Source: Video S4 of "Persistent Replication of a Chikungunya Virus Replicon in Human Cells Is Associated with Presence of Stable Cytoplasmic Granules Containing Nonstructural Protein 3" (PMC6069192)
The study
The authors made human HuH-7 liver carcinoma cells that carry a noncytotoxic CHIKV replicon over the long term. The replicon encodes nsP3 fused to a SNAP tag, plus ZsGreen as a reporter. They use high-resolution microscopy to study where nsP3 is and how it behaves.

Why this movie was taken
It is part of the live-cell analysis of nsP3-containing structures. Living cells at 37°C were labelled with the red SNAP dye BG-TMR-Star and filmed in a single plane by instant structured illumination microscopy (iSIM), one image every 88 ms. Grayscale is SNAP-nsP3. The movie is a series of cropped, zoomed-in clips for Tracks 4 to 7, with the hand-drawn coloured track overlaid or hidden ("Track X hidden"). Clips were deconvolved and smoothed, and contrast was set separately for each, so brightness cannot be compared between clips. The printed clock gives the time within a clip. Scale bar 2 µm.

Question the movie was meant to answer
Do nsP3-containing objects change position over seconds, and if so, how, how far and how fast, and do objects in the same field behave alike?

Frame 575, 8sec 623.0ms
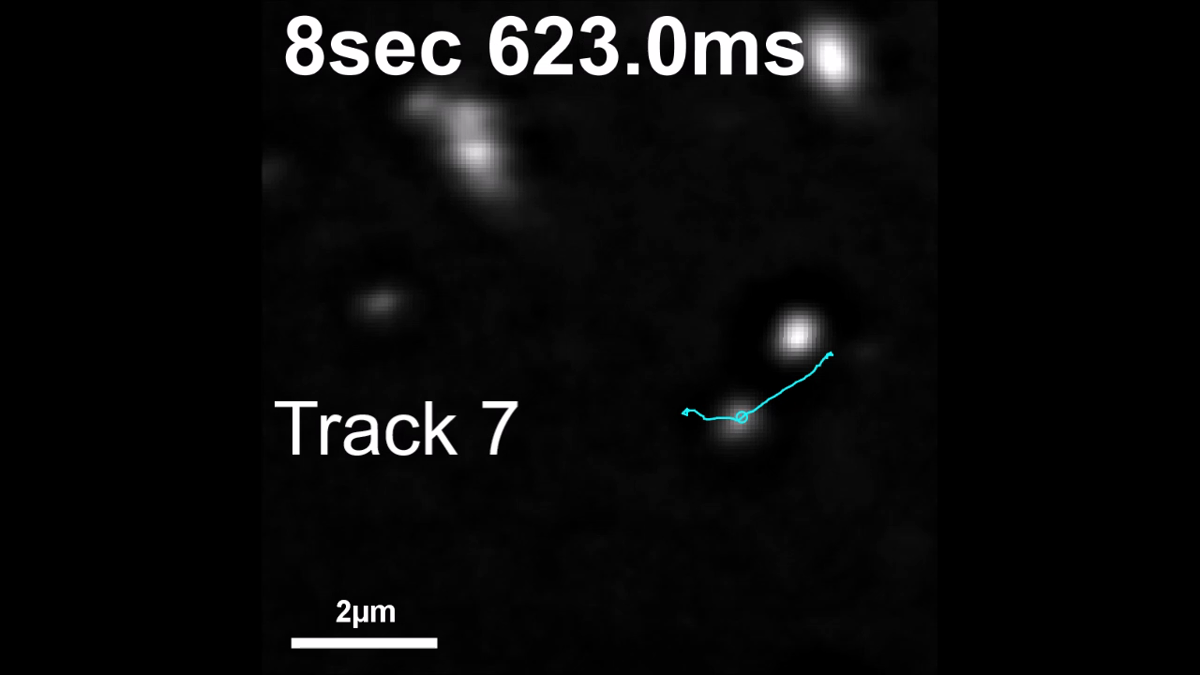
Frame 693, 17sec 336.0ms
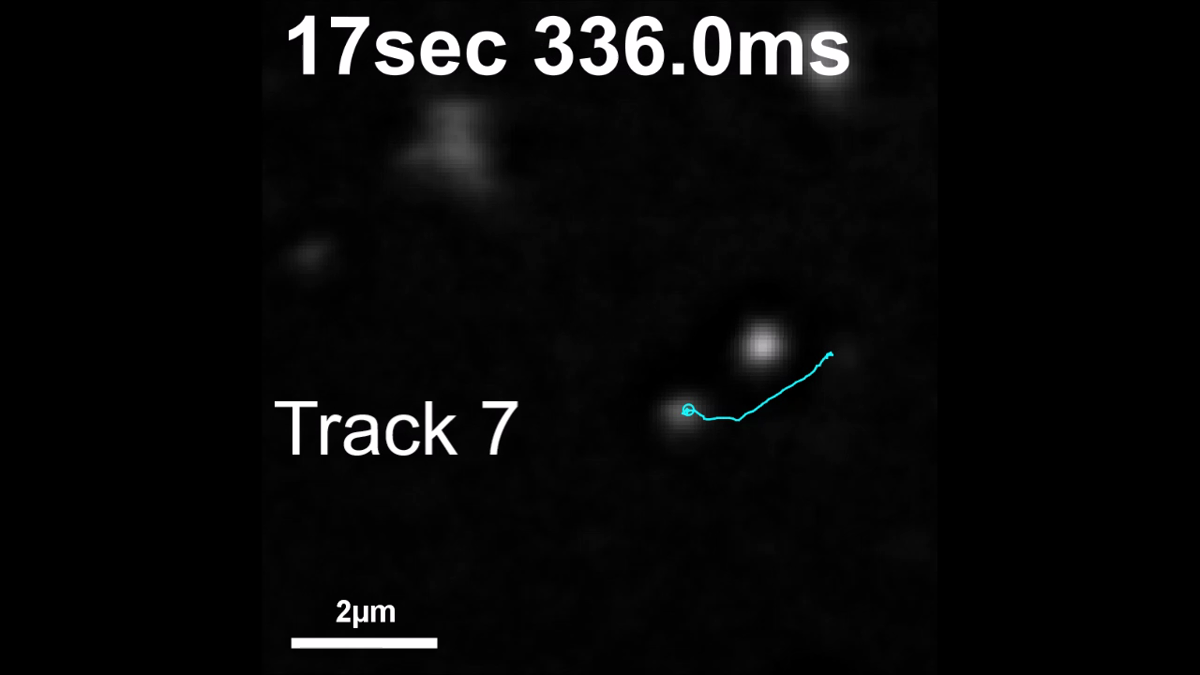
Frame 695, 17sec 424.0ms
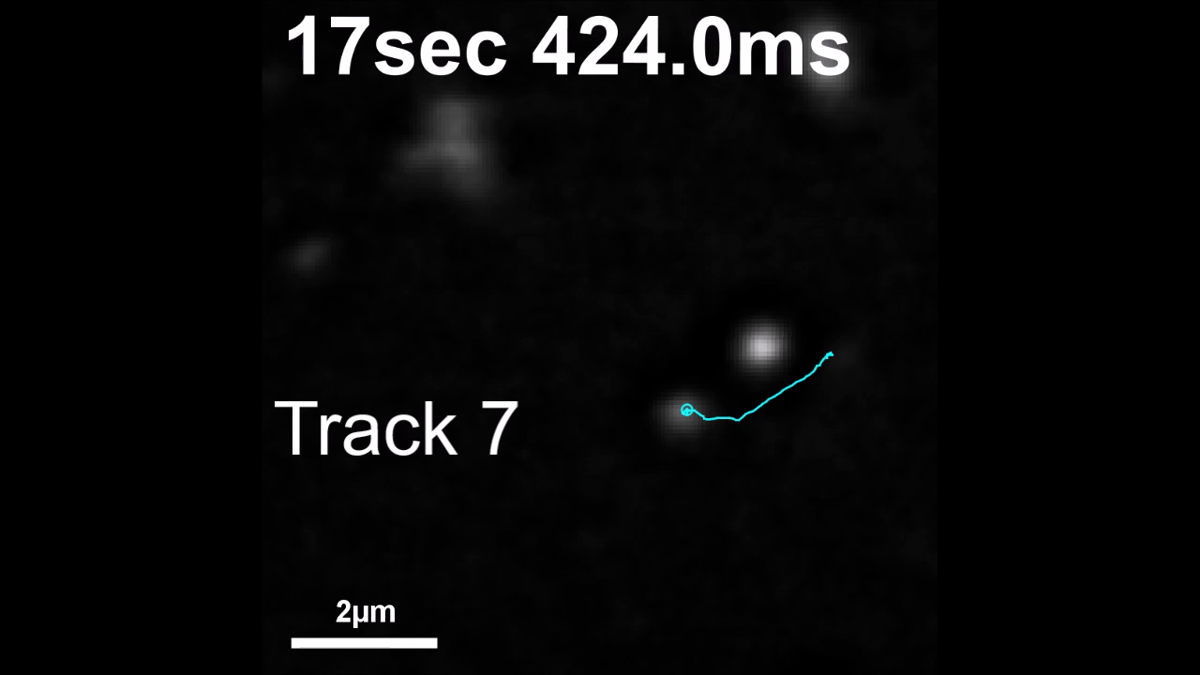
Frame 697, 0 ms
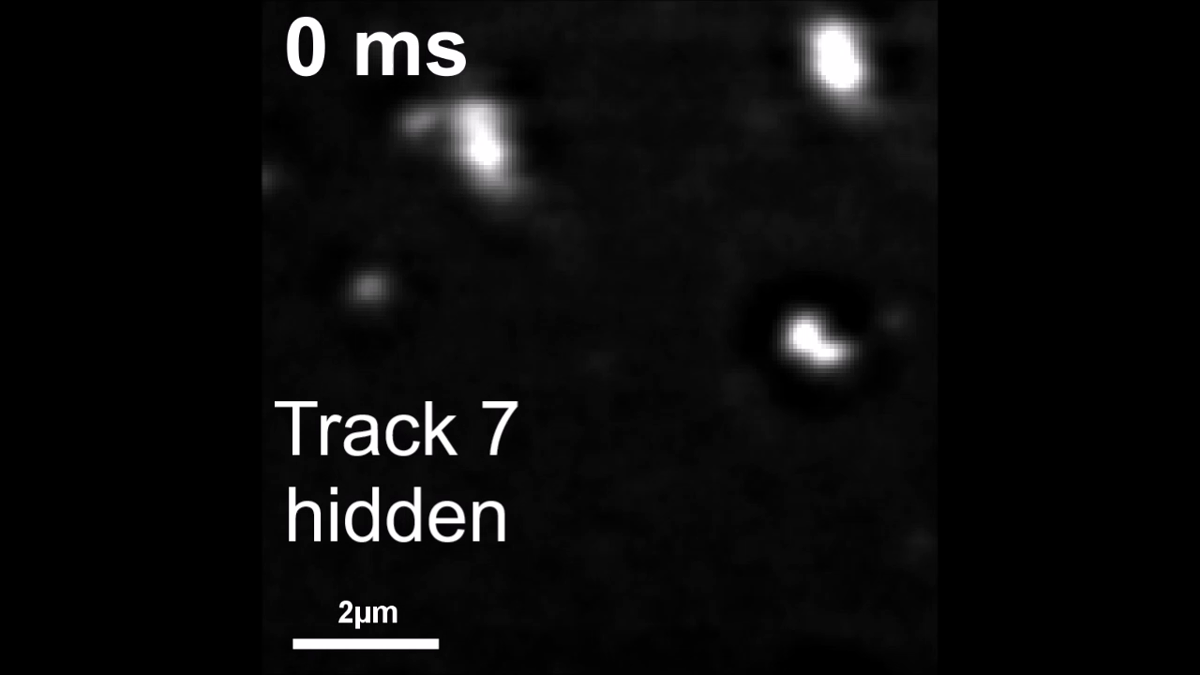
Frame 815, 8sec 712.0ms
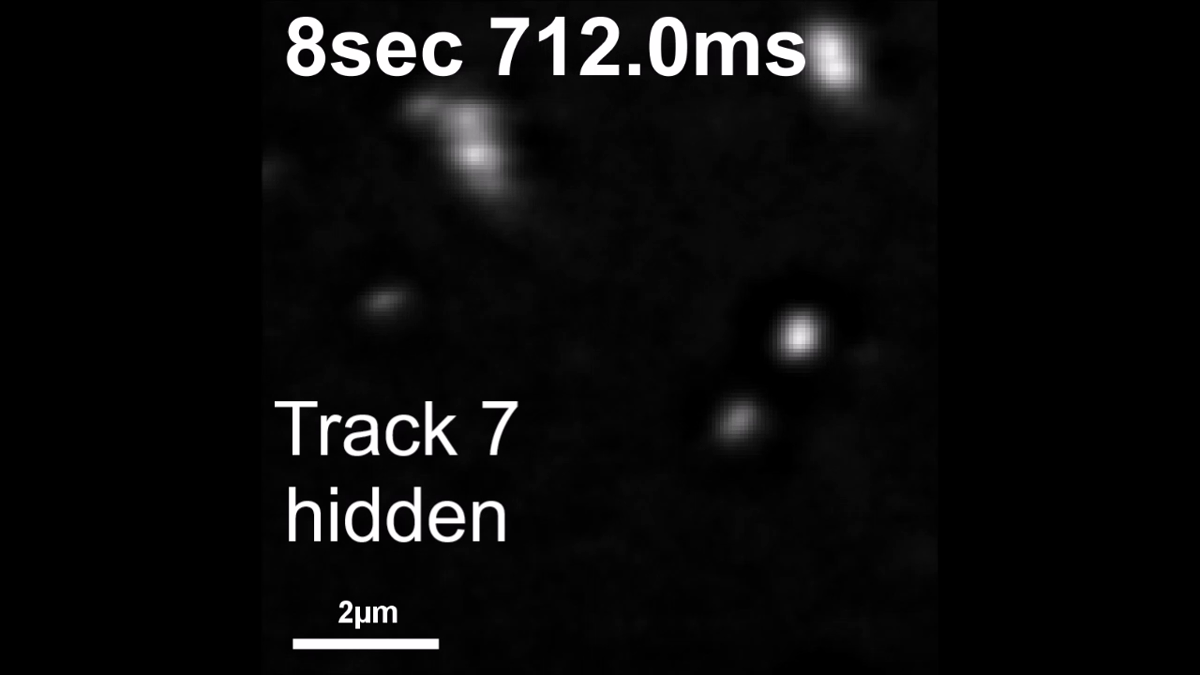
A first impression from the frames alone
NsP3 bodies in contact turn around each other instead of coalescing, in two separate clips. Seen: the Track 7 punctum stays 0.4-0.5 µm from its partner's centre while swinging about 65° around it, then leaves. In the other clip the Track 5/6 puncta overlap for about 0.7 s and reappear as two peaks on an axis across their line of approach. They then keep company. Known: liquid droplets in true contact usually coalesce and round up, and for sub-micron bodies this can take seconds or less. Inference: the surfaces may be sticky but non-merging, as for solid-like or membrane-bound bodies, and the bodies may roll or slide before separating. The notes treat the two cases separately; their recurrence suggests a general contact behaviour. With a single plane, bodies at different depths could look the same, and identities in the Track 5/6 pair may swap.

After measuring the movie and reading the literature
Close nsP3 spots pass by; rotation not shown
Two of two pairs of chikungunya nsP3 spots came close and were later seen as two again, but in one pair the apparent turning was a straight-line departure past a neighbour and in the other it could not be told from independent random motion, so sticking or rolling is not shown in either.

What cannot be tested comes first: one plane and one dye cannot show that these bodies touch, stick or exchange nsP3. What can be tested is the geometry of two pairs.

Both pairs (2 of 2) come close and are later seen as two spots. Turning about a partner is established in neither (0 of 2).

In the Track 7 clip the reader's numbers hold. The punctum sits 0.391 ± 0.015 µm from its partner for 3.8 s; the line joining them then swings from 37 to 90 degrees while the gap grows only from 0.38 to 0.46 µm. But turning around a partner means following an arc, and this punctum does not. An arc about the partner misfits by 2.80 px over frames 749-777 and by more in longer windows, against 0.59 px for a straight line. The authors' overlay agrees. Simulated arcs misfit an arc by only about 0.5 px, so an orbit would have shown; a good line fit alone would not have decided, because simulated arcs also fit a line to 0.7-1.3 px over so short a path. A body leaving in a straight line past a neighbour shows a changing angle and a briefly near-constant distance. What moves it is untested.

In the Track 5/6 clip two puncta approach, overlap as one blob at about 4.2-4.8 s and reappear on a roughly perpendicular axis. Afterwards the angle wanders both ways. Independent walkers with the measured diffusion stay as close in 11-15% of simulations without confinement, and positions drawn independently from the same clouds would on average be closer than observed. Against my reading, step correlation in x rises from -0.08 to 0.41 after contact and the shortest-lag MSD ratio from 1.38 to 1.87; correlation in y falls and the longer lags do not rise. A weak bond is not excluded.

None of the 5 other movies opened shows a turning pair, but these were judged by eye. Track 8 ends as a bump on a bright body, and a two-lobed body near Track 10 stays two-lobed while tilting somewhat; both are saturated. Track 2 bends round a body outside visible contact. S1 and S6 could not test it.

The paper draws these tracks in Fig 6A without discussing pairs in the passages read. It already concludes from photobleaching and lysates that the granules are static inside and stable. Touching granules that do not fuse are known for oskar RNP granules.

So a general contact behaviour cannot be drawn from these two dissimilar events. The residue is one pair: the steady spacing and correlated jitter (r 0.80/0.65) of Track 7 and its partner before departure, which may be adhesion, a shared structure or blending in the fit.

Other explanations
A) Sticky, solid, non-merging bodies that roll. For: resting Track 7 separation is very steady (SD 0.015 µm) and the two bodies' steps correlate (r 0.80 in x, 0.65 in y), not shared with a distant cluster (r -0.27 to 0.18); Track 5/6 x-step correlation rises from -0.08 to 0.41 and the short-lag MSD ratio from 1.38 to 1.87. Against: straight exit of Track 7; its correlation persists at 0.39/0.48 after separation; Track 5/6 y correlation falls and longer-lag ratios do not rise. Whether blended fits create such correlation was not simulated. Rolling about 10%; static adhesion of the Track 7 pair before departure about 35%.
b) Bodies at different depths. Single plane; separations down to 0.22 µm, below the apparent spot width (FWHM about 0.35 µm). Cannot be excluded, especially for Track 5/6; about 40%.
c) Vesicles sharing an organelle or filament. The paper shows nsP3 co-trafficking with CellMask structures, not for these puncta.
d) Brief merger and re-splitting in Track 5/6. Two Gaussians fit better but identity is ambiguous; about 5-10%, not testable here.
e) Deconvolution artefact. Not the source of two bodies in Track 7, which separate fully; separations below about 0.3 µm are model-dependent.

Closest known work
Nearest opened: PMC9042795 (passages): oskar RNP granules in live oocytes touch but do not fuse or relax over 4 min and are solid-like; same kind of claim as the reader's inference, in another system with much longer contact. PMC6069192 (source, opened): same tracks, static interior from FRAP; does not analyse pairs. PMC5312085 (passages): Sindbis nsP3-eYFP live imaging, glycoprotein vesicles fuse with large replication-protein vacuoles; differs in virus, structures and outcome. PMC5515888 (passages): earlier SNAP-nsP3 replicons, hourly imaging; no second-scale contacts in passages read. PMC10978804, PMC10088059 (search abstracts only): docking, fusion and fission of stress granules/P-bodies. Left as new: only the pair measurements here, on two events; no new behaviour.

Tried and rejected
Orbit of Track 7 about its partner: rejected by line against arc fits, authors' overlay and simulated controls (13, 26). Bond in the Track 5/6 pair: MSD ratios, step correlations and random-walk nulls are mixed and do not establish one (18). Shared stage jitter as the cause of the Track 7 correlation: distant cluster does not share the steps (18). Repeated or spliced frames: frame differences vary smoothly within clips (3). Simple peak finding on Track 5/6 picked up caption text; fits restricted to the spots used instead (6, 12). Automatic tracking of S2 picked up scale-bar text and is not used (36). Summed brightness as a test of merger: uninformative because of bleaching and display clipping (12). Not run: simulation of independent jitter with blended fits; simulated single body fitted with two Gaussians.

